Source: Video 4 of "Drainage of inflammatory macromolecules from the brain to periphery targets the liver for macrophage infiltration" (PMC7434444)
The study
The authors microinject bacterial lipopolysaccharide (LPS), an immune activator, into the brain tectum of living zebrafish larvae at four days post-fertilization and examine whether and how peripheral organs and innate immune cells respond.

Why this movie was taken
It is a long-term live record of the liver region, made to follow individual macrophages. The larva received LPS in the brain together with Dextran-Alexa 568, a red tracer used to validate the injection. Left panel: merge of hepatocytes (fabp10a:DsRed, red) and macrophages (mpeg1:GFP, green). Right panel: the GFP channel alone in greyscale. The dashed outline and label in the opening frame mark the liver; arrows there point to macrophages. The tracer also labels the pronephros in the red channel. Confocal 3D view of a 6 µm volume, 40x objective, one volume every 2 min for about 10 h, beginning 12 h after injection. The printed clock (h:min:s) counts from the start of imaging. Playback 30 frames per second.

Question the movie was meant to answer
How do individual macrophages in the liver region behave over many hours after brain LPS injection, in position, shape, movement and time spent within the liver?

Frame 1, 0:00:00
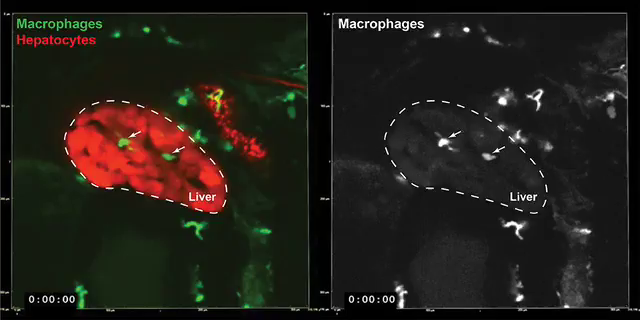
The larval liver is a compact mass of fabp10a:DsRed hepatocytes threaded by blood sinusoids, with mpeg1:GFP macrophages able to patrol in and around it. Macrophages sense microbial products, engulf material and crawl through tissue by remodelling their actin cytoskeleton. In other work, larval zebrafish livers already contain some macrophages (PMC6904306) and gather many more when hepatocytes are damaged (PMC6328554), so cells found inside may be either settled or recently arrived. The experiment asks whether an immune stimulus given in the brain changes how these cells enter, move within and leave a distant organ.

Twelve hours after LPS, two macrophages already lie within the liver, in or beside DsRed-poor gaps between hepatocytes that are probably sinusoids or other non-hepatocyte spaces. One has a bright body with thin processes, suggesting it is probing its surroundings; the other is compact. More macrophages sit along the liver edge and beyond it, some rounded and some branched, so the nearby population is mixed in shape. Dextran in granules along the pronephros shows that injected material has left the brain, probably through the blood; elsewhere, small dextrans injected into the blood are filtered and taken up by pronephric tubule cells (PMC9235069). LPS could have travelled too. A branched macrophage there overlaps the tracer, by uptake or mere superposition. One frame cannot show whether any cell is arriving, staying or leaving.

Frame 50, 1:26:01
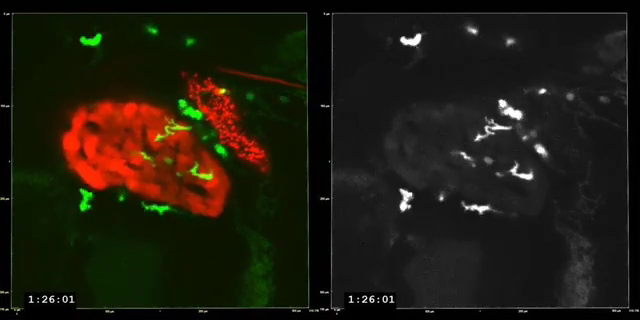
The macrophage population in this liver section has grown from two cells to about four, and the cells behave very differently. The compact macrophage holds its place for the whole interval, rounded and with few or no visible processes, so it is either settled or inactive. Its bright neighbour also stays local but thins into an elongated form. A third appears by 0:06 as a thin strand some 20 to 25 µm inside the kidney-facing border, not at the border itself. It reaches toward that border and carries long branches by 0:42, has pulled nearly everything back by 1:04, then branches inward again from 1:08. It probably squeezes and probes along narrow paths between hepatocytes or in sinusoids, using repeated actin-driven extension and retraction. A fourth begins as faint processes just inside the same border at 0:50, beside a macrophage in the seam, reaches deeper at 1:06 to 1:12, and is thicker, brighter and closer to the liver tip by 1:26.

The fourth cell's start at the border fits recruitment from the well-populated margin, though its body is never seen crossing. The third cell's first appearance well inside instead fits a cell climbing into the thin 6 µm volume from deeper liver. Outside, macrophages along the liver edges reposition and reshape within minutes, showing a mobile pool close at hand.

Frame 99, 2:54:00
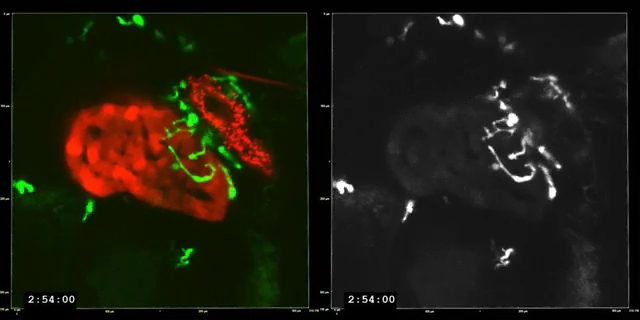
Macrophages are now working mainly in the kidney-facing part of the liver, and short, branched cells there have given way to one greatly stretched form. The elongated mid-liver macrophage fades from its place by 1:56, while a strand extends between it and the branched macrophage toward the liver tip. From 2:02 to 2:06 this strand and the tip-side macrophage run together, and by 2:10 only one branched form can be told apart, so which cell became the stretched one is uncertain. By 2:26 it spans a curved path some 85 to 90 µm long that it still occupies at 2:54. It is probably fitting itself along a sinusoid or a seam between hepatocytes, where it could sample blood or cell surfaces, though two cells end to end could look similar. Above it, branched macrophages keep remodelling, while a small compact cell stays beside the strand, close to its old place.

Residence clearly varies: rounded macrophages show in the opposite lobe only briefly, one at the rim of a DsRed-poor gap at 2:08 and one at 2:40 that lengthens and fades by 2:46, so they passed through or crossed the thin volume. Outside, macrophages leave much of the lower liver edge, while others line the pronephros and, by 2:52, the tip margin. Entry across that border remains plausible but unresolved.

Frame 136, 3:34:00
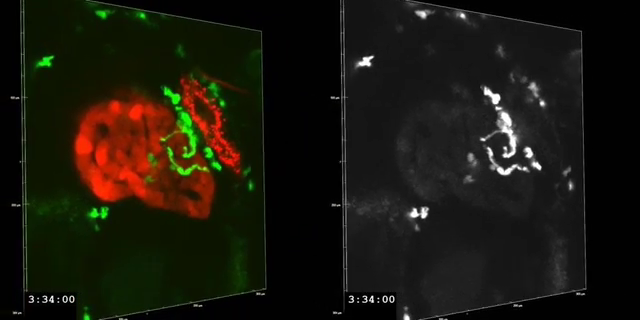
Two macrophages in the kidney-facing part of the liver are staying put while constantly changing shape, so residence here does not mean rest. The stretched cell pulls in to a forked form about 50 µm long by 3:06, extends again from 3:14, and by 3:18 spans some 80 µm along much of its former curve, with its far end now nearer the kidney-facing border. This favours one elastic cell over two end to end. Its neighbour extends a thin process and a hooked arm, so together they nearly encircle a patch of hepatocytes. Reuse of much the same path suggests physical tracks, probably sinusoids or seams between hepatocytes, that they repeatedly survey.

The small compact cell remains beside them. Two faint groups of rounded signal appear in mid-liver by 3:32, possibly at the limit of the imaged depth. The tip-margin macrophage does not simply vanish: from 2:54 to 3:04 it slides along the outer liver surface at a few µm/min and joins the macrophages crowding the kidney-facing border. Part of that crowd therefore gathers by crawling along the liver edge. Contact there with the hooked cell leaves entry unresolved. The liver's narrowing at 3:34 is only rotation of the view with the clock stopped.

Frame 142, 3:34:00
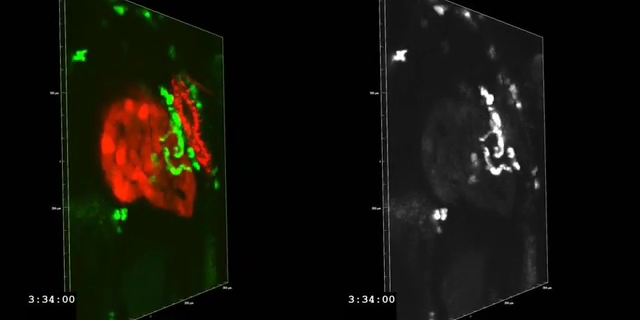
The liver and its macrophages are caught at a single instant: the clock stays at 3:34:00 while the view turns, so no cell has moved, and the apparent narrowing of the liver and crowding of macrophages toward the pronephros are not migration.

The turned view does give a modest test of position. The stretched macrophage and its hooked neighbour keep their places relative to the surrounding hepatocytes, and so do the two faint cells in mid-liver. This fits all of them lying within the same thin slice of tissue, although 6 µm, about the thickness of one cell or less, gives little parallax to prove it. The hooked cell does not separate from the macrophages at the kidney-facing border, so whether they truly touch, and whether any cell is entering there, stays open. Only later time points can show whether the two long cells keep to their paths and whether the faint pair stays.

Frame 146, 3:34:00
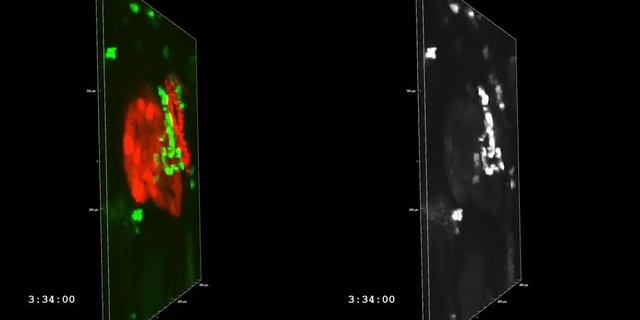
The macrophages have done nothing new here: the clock is still at 3:34:00 and the view is only turning further edge-on, so every cell is held at the same instant. The stretched cell, its hooked neighbour and the faint pair in mid-liver keep their order among the hepatocytes, which adds little to the earlier view.

The steeper angle does carry one caution. The chain of macrophages along the kidney-facing border now begins to overlap the Dextran-labelled pronephros, although no cell has moved. That overlap comes from the line of sight and is not evidence that these macrophages have taken up tracer or touched the tubule. The faint pair stays dim from this angle too, so these cells may lie partly outside the imaged slice or simply express less mpeg1:GFP. Whether they stay, and whether any border cell enters the liver, needs later time points.

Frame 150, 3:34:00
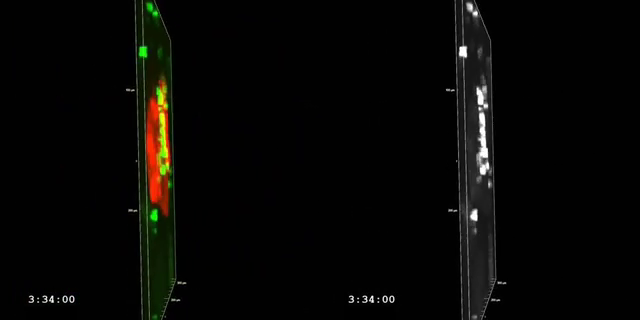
The macrophages and hepatocytes are still held at the same instant, 3:34:00, and the view has now turned almost edge-on, so no cell has moved, changed shape or entered the liver. The macrophages along the kidney-facing border, the stretched cell and its hooked neighbour now collapse into one column over both hepatocytes and pronephros. The growing overlap of mpeg1:GFP with DsRed and Dextran comes from the line of sight and does not show uptake of tracer or of hepatocyte material.

This angle shows how little of the liver's depth is sampled: hepatocytes and macrophages together occupy a sheet only about one cell thick. A macrophage climbing or sinking a few micrometres along a sinusoid would therefore appear or vanish without crossing the liver border. That weakens any reading of the brief visits seen earlier as true arrivals or departures, whereas the compact cell's long stay is more secure.

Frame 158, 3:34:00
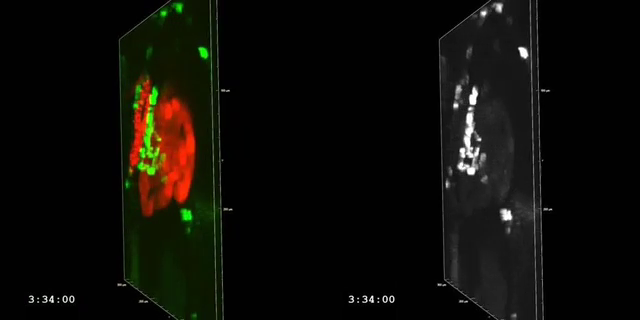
The macrophages are still held at 3:34:00, so none has moved. The view has passed edge-on and now opens from the opposite face, which reverses the order of liver and kidney tubule without any migration.

As the tissues separate, most of the apparent mpeg1:GFP overlap with the Dextran-labelled pronephros and with hepatocytes disappears. This supports the earlier reading that it came from the line of sight, not from uptake. Most of the border macrophages form a nearly continuous file in the narrow space between pronephros and hepatocytes, with a few on the tubule's far side. That space is probably a tissue seam or vessel they can crawl along, and it places a macrophage supply right beside the liver.

The hooked cell's branches still reach from the end of this file toward the hepatocytes. They could belong to a cell entering, leaving or simply probing across the border, and only later times can tell.

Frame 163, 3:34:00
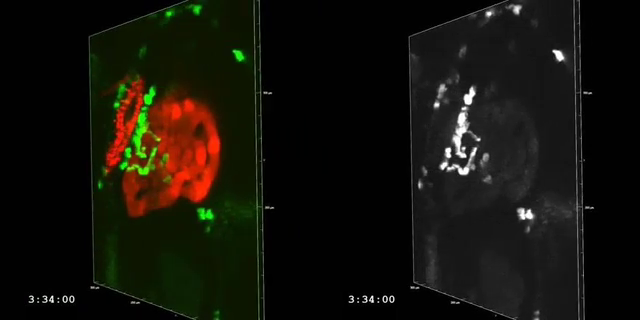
The macrophages are still held at 3:34:00, so none has moved; the liver only appears to broaden as the view turns back toward its face.

Seen more openly, the file of macrophages stays apart from most of the Dextran-labelled pronephros, which again argues against widespread tracer uptake by these cells. The tubule resolves into two granular strands around an unlabelled gap, probably two limbs or opposite walls. Its granules fit Dextran held in endocytic vesicles of tubule cells.

At the lower end of the file, a thin process reaches toward the hepatocytes, and thicker arms partly frame a small patch of them. This fits macrophages probing along hepatocyte borders, but where one cell ends and the next begins is unclear. The faint pair remains separate from this network, among the hepatocytes. Whether any border cell enters still needs later times.

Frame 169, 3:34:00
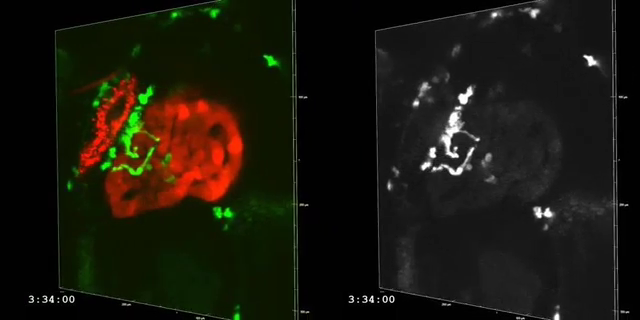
The macrophages are still held at 3:34:00; the view is only turning back toward the liver's face, so none has moved or changed shape.

The opening angle separates the two long cells better. The stretched macrophage runs as a bent, fairly even strand among the hepatocytes, and a small gap parts its upper end from the knobbed tip of the thin process coming off the border file. This supports two neighbours almost meeting around one hepatocyte patch, although a link too thin or dim to detect, or one outside the slice, remains possible.

The largest DsRed-poor spaces, in the opposite lobe and near the lower edge, hold no obvious macrophage. At this instant, then, the long cells follow narrow routes, probably fine sinusoids or seams between hepatocytes, and do not occupy the widest gaps. Whether the border cell is entering still needs time to advance.

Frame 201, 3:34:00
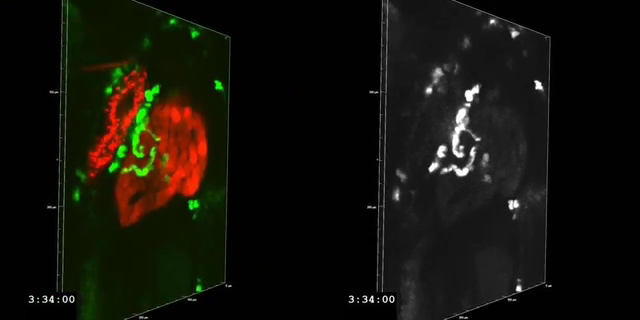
The macrophages are still held at 3:34:00, and none has moved. The view has swung through face-on and is narrowing again, so the liver's apparent slimming is not a tissue response.

Seen face-on, the hooked macrophage seems to straddle the liver border. Its thick body, or a cluster of bodies, lies in the seam beside the pronephros, while a thin knob-tipped process and a hooked arm reach over DsRed hepatocytes. A cell can probe this way with its bulk still outside, so the posture alone does not show entry. The small gap between the thin process and the stretched cell persists on both sides of face-on, strengthening the case for two neighbours.

Hepatocytes around these arms are dimmer in DsRed than those in the opposite lobe. Uneven reporter expression or a partial cut through the tissue could explain that, so it is not evidence of macrophage damage or engulfment.

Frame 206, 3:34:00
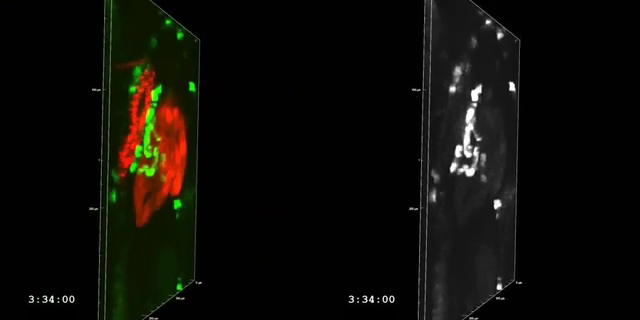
The macrophages are still held at 3:34:00 while the view turns toward edge-on, so none has moved, and the liver and pronephros only seem to draw together. The mpeg1:GFP overlap reappearing where the top of the border file meets the Dextran-labelled tubule comes from the line of sight and is not uptake.

One comparison survives the turning, because every cell is foreshortened alike. The macrophages away from the kidney-facing border, including the lobed one just off the lower liver edge, are compact, whereas those in the seam and among the nearby hepatocytes are mostly drawn out or branched. This difference belongs to the instant and is not a rule of place: macrophages outside the liver were long and thin at 0:18, along the lower edge at 2:12, and off that edge again at 3:18. Tight spaces may therefore mould the cells among hepatocytes, but they are not needed for a stretched shape. The faint, compact cells in mid-liver likewise show that being among hepatocytes does not by itself force a long shape, unless only part of each cell is sampled.

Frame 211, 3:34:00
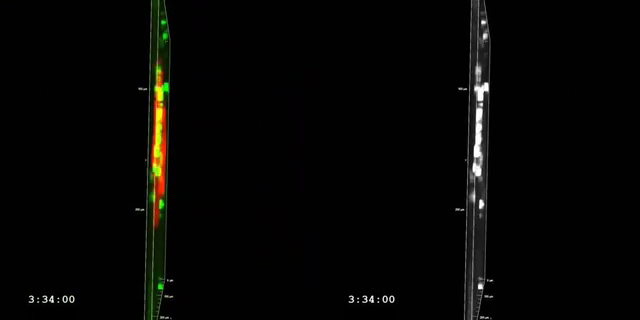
The macrophages are still held at 3:34:00, and none has moved. The view has turned edge-on again, so liver, pronephros and border file collapse into one column, and the renewed mpeg1:GFP overlap with DsRed and Dextran is line of sight, not uptake.

The axis of the turn runs across the liver, from its upper to its lower edge, so position along that direction is nearly unchanged, and this is informative. The bright file and the long cells among the hepatocytes occupy roughly the same 70 to 80 µm stretch as the Dextran-labelled pronephros and stop near its lower end. The last 40 µm or so, which is the tip and the lower edge, holds no obvious macrophage; the cells overlapping it now lay outside it before the turn. Taken with the face-on view, macrophages are therefore clustered where liver and tubule run side by side, probably because the seam gives access or local signals hold them there, though one thin slice at one instant cannot separate these.

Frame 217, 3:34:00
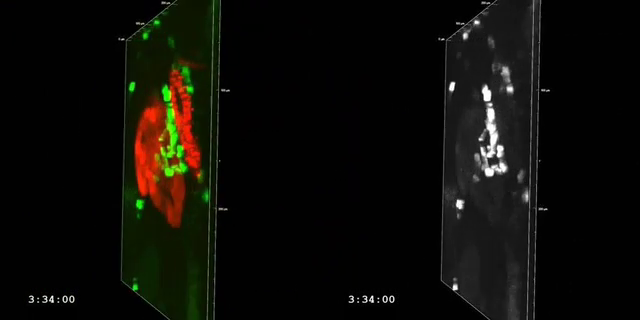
The macrophages are still held at 3:34:00, so none has moved or entered the liver; the view has only passed edge-on and is opening again, which makes liver and pronephros seem to part.

This opening confirms that the last 40 µm or so of liver, toward the tip, holds no obvious macrophage in this slice, because the cells level with it lie off its two sides.

The overlap of mpeg1:GFP with Dextran clears along most of the border file but persists in one small, dim cell at the pronephros's lower end. That macrophage may have taken up tracer, although blur between neighbours or tubule material above or below it could look the same. The faint pair likewise keeps a mixed GFP and DsRed signal, which fits cells lying closely among hepatocytes and does not show engulfment. Later times are needed to test either case.

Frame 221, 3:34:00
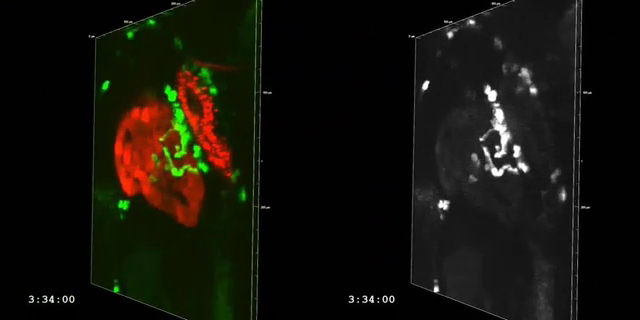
The macrophages are still held at 3:34:00, so none has moved or reshaped; the liver and pronephros only seem to broaden apart as the view turns back toward face-on.

The wider angle weakens one suspicion from the last note. The dim macrophage at the pronephros's lower end now sits beside the last Dextran granules, with little overlap left, so it is more likely a neighbour of the tubule than a cell loaded with tracer.

The frame around the lower hepatocyte patch also resolves into parts: the hooked arm above, the bent stretched macrophage along the side and below, and two compact bodies toward the kidney. The stretched cell's lower limb nearly meets one of these bodies. Several macrophages therefore probably share this small territory, perhaps drawn by the same local cue or channelled by the same seams, though whether they touch or signal to each other cannot be told from one instant.

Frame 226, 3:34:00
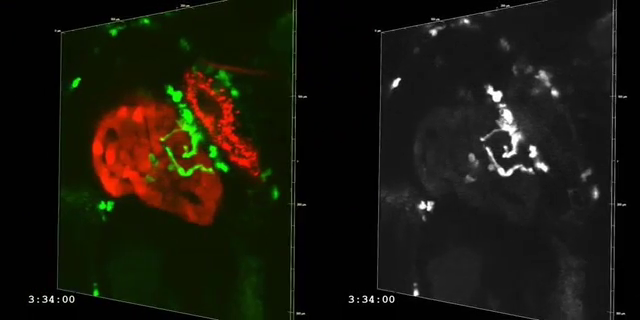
The macrophages are still held at 3:34:00, so none has moved or reshaped; the liver and pronephros only seem to broaden as the view nears face-on.

The hepatocyte mass now shows a feature that supports the idea of narrow tracks. A thin DsRed-poor slit runs down through the upper liver toward the knobbed tip of the thin process and the upper end of the stretched macrophage. It is probably a fine sinusoid or a seam between hepatocytes, about the calibre these long cells seem to follow. It holds no obvious mpeg1:GFP now, although faint signal lay in it at 3:02, so such routes exist beyond those occupied at this instant. Whether it joins the macrophages' path is unclear.

The small rounded body against the bend of the stretched cell sits where the compact macrophage has been since about 2:18, so it is most likely that same resident cell. The faint mid-liver signal is separate from it.

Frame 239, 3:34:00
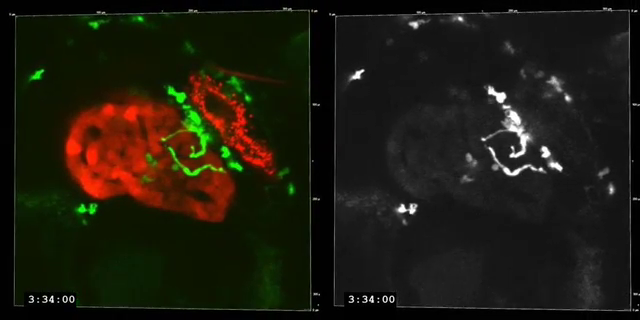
The macrophages are still held at 3:34:00, so none has moved or reshaped; the liver only appears to broaden because the view is now almost face-on.

With little foreshortening left, the stretched macrophage's reach can be judged: its bent strand follows roughly 80 to 85 µm of path yet stays only a few micrometres wide. If it is one cell, it has traded a compact body for contact with many hepatocytes, probably by spreading along a continuous sinusoid or seam. The patch it frames with the hooked cell is about 30 µm across, so it holds several hepatocytes. That looks more like macrophages surveying tissue borders than surrounding one cell to engulf it.

The rounded body beside the bend has a weaker mpeg1:GFP signal than the strand. It also kept its place at 3:06, when the strand had pulled in. Both point to a separate macrophage, the long-resident compact one, against which the stretched cell lies.

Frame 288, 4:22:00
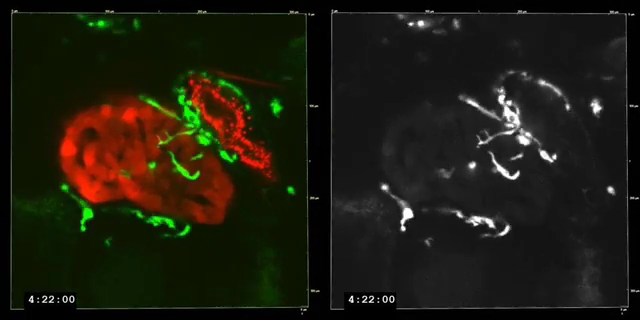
With time running again, the stretched macrophage pulls in and re-extends along the same path, which is the clearest sign yet of one elastic cell on a fixed track. It still spans about 85 µm at 3:50, gathers by 3:54 into a thick body about 40 µm long at its kidney-facing end, and by 4:02 to 4:04 again spans 85 to 95 µm along the old curve, extending at about 5 µm/min. It then withdraws the kidney-facing half, so at 4:16 it is a short rod at the mid-liver end, and by 4:22 it lengthens again to about 50 µm. It probably shuttles along a sinusoid or hepatocyte seam, though movement in depth or a look-alike cell cannot be excluded.

When the strand leaves at 3:54, the compact resident beside it stands alone as a rounded body, so it was never a side branch. The upper faint mid-liver signal brightens into a second compact macrophage that stays to 4:22.

The hooked cell withdraws its arms toward the border file by 3:50; a thin process reaches in again from the file at 4:02 and is forked by 4:08 to 4:22. From 3:48 another macrophage stretches from the file along the upper liver edge. Others line the lower edge, branched at 3:58 and drawn out along the surface by 4:22.

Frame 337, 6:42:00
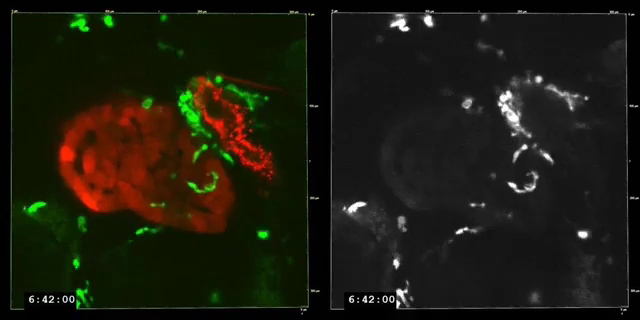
Macrophages now move clearly along narrow routes within the liver. The second compact mid-liver macrophage swells into an oval body at 5:00 at the lower end of the DsRed-poor slit; at 5:02 it is gone from there and a rod fills the slit, its lower end where the oval lay. The cell probably slid in, about 20 µm in two minutes. It shifts slowly to the outer end by 6:02 and fades there by about 6:30. This strongly supports preformed tracks, probably sinusoids or hepatocyte seams.

The shuttling macrophage spans about 80 µm again at 4:34, then gathers at its kidney-facing end by 4:40. Above it, the forked process loses its visible link to the border file by 4:28 while its tip thickens, leaving a wedge among the hepatocytes until about 4:56. This is the best candidate for entry, unless the link merely thinned or left the slice.

From 5:28 two macrophages work near the tip. One lines the margin to 6:06, then appears to bend along the lower edge, where small branched pieces remain to 6:42. The other branches in mid-liver around 6:06 and is a hooked cell near the kidney-facing border by 6:34.

A dim rounded macrophage sits in a gap of the opposite lobe from 5:34 to 6:02. A faint compact cell is back at the resident's old site at 5:40 and again at 6:40. The border file persists.

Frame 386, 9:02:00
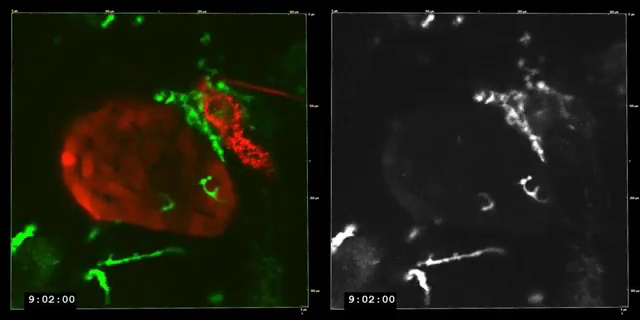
Macrophages show both long residence and long-range patrol in the same liver. Near the kidney-facing border, one territory stays occupied at every time point for over two hours: the hooked macrophage branches by 7:06, spreads into long arms at 7:28, lies as a curved strand from 7:48 to 8:02, curls into a compact loop at 8:12 that sends out a thin arm by 8:16, and is a small forked cell by 9:02. This is probably one cell.

The second macrophage travels. A small cell near the lower edge at 6:42 branches at 6:46 and enters the opposite lobe, where it forms a strand about 50 µm long by 7:06. It then reaches back toward the tip by 7:28, draws its rear out of the lobe by 7:36, and shrinks to a spot in the lower liver at 7:48. By 7:52 signal shows at the tip's lower margin, perhaps the same cell. It probably crawled both ways along one sinusoid or hepatocyte seam.

Just outside the lower edge, a thin macrophage stretches from about 70 to 95 µm between 8:16 and 9:02. The border file persists and extends over the upper edge, and from 8:26 mpeg1:GFP signal lies over the pronephros's central gap. The lower notch smooths out, perhaps through tissue drift. DsRed dims steadily, most simply by bleaching, so it does not show hepatocyte damage.

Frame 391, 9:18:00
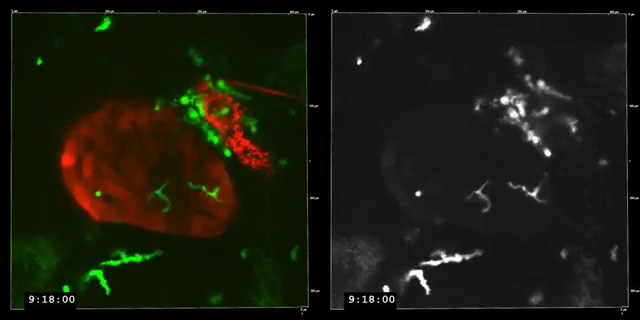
The two macrophages inside the liver are surveying from fixed bases, sending processes out while their bodies stay put. The forked one near the kidney-facing border throws a thin arm toward mid-liver within four minutes. The arm looks broken and beaded at 9:12 to 9:14 and is more continuous again at 9:18, so it probably thins or dips out of the slice. Its curved neighbour branches more slowly, with a new upper process between 9:12 and 9:18. A gap remains between them, and neither crosses the border.

A small, round mpeg1:GFP cell is bright in the opposite lobe only at 9:18, after a faint spot at a similar site at 9:08. It may be a brief visitor, perhaps carried in a sinusoid, or a cell moving in depth.

Outside, the border file resolves into several rounded bodies as its cells pull in their extensions. The signal over the pronephros's central gap, dim at 9:02, brightens again at 9:12, so a macrophage there is probably moving in and out of the slice. The long macrophage below the liver shortens from about 90 to 65 µm and thickens, so stretching there is reversible too.

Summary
Macrophages patrol a young liver by extending, retracting and crawling, probably along sinusoids and seams between hepatocytes. At 0:00, 12 hours after brain LPS, two mpeg1:GFP macrophages lay among the DsRed hepatocytes, and about four did by 1:26. By 2:26 one stretched along a curved path of about 85 µm, beside a hooked cell reaching in from the border by 2:54. At 3:34 the clock stopped while the view turned, showing a sheet only about one cell thick. The stretched cell then gathered at one end of its path (3:54), re-extended (4:02), gathered at the other end (4:16) and stretched again (4:34). A compact macrophage filled a slit in the upper liver at 5:02 and moved slowly outward until about 6:30. A kidney-facing territory stayed occupied from about 6:34 to the end, while another cell went into the opposite lobe and back between 6:46 and 7:48. At 9:18 two thin, branched macrophages still probed the liver. A growing group beside the Dextran-labelled pronephros offered a possible source of recruits.

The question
The movie answers this partly. Shape and movement are clear: individual macrophages switch between compact, branched and stretched forms within minutes, some while staying local and some while travelling tens of micrometres. Occupancy varies: a compact cell stayed near one site for more than four hours with only a small shift, one territory was held for over two and a half hours, and some visitors lasted minutes (2:08, 2:40). Exact residence times are not secure, because cells can leave the 6 µm volume in depth. Border crossing is suggested, not proven: a forked process from the border file became an isolated, thicker body among the hepatocytes at 4:28. This movie has no control larva, and a companion recording of an unstimulated larva also shows branched and compact macrophages around the liver, so none of this can be attributed to LPS from shape alone.

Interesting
Macrophages reused narrow routes. One path was spanned again at 3:18, 4:02 and 4:34, and the slit, with no obvious macrophage at 3:34, took in a whole cell within two minutes at 5:02. Preformed tracks probably guide surveillance. I am fairly confident of the tracks, less so of their nature: the study's vascular recording describes macrophages inside, beside and independent of vessels. Endothelial labelling in this same view, through the full liver depth, would decide.

Macrophages gathered between liver and pronephros: their labelled area there at least doubled in three hours, and one cell crawled in along the liver edge (2:54–3:04). The seam could be a staging site, kidney signals could hold cells there, or it could reflect blood-forming tissue, since blood stem cells begin to colonise the pronephros at about this age (PMC6904306). The gathering is clear in this slice, its cause is not. Photoconverting these cells would show whether they enter the liver, and vehicle-injected larvae would test the role of LPS.

Most border macrophages showed little Dextran although the adjacent tubule was full of granules. The tubule may clear tracer before macrophages meet it, or they may take up little. I am fairly confident of the separation, less so of the reason. Labelled LPS with a lysosome marker could test uptake.

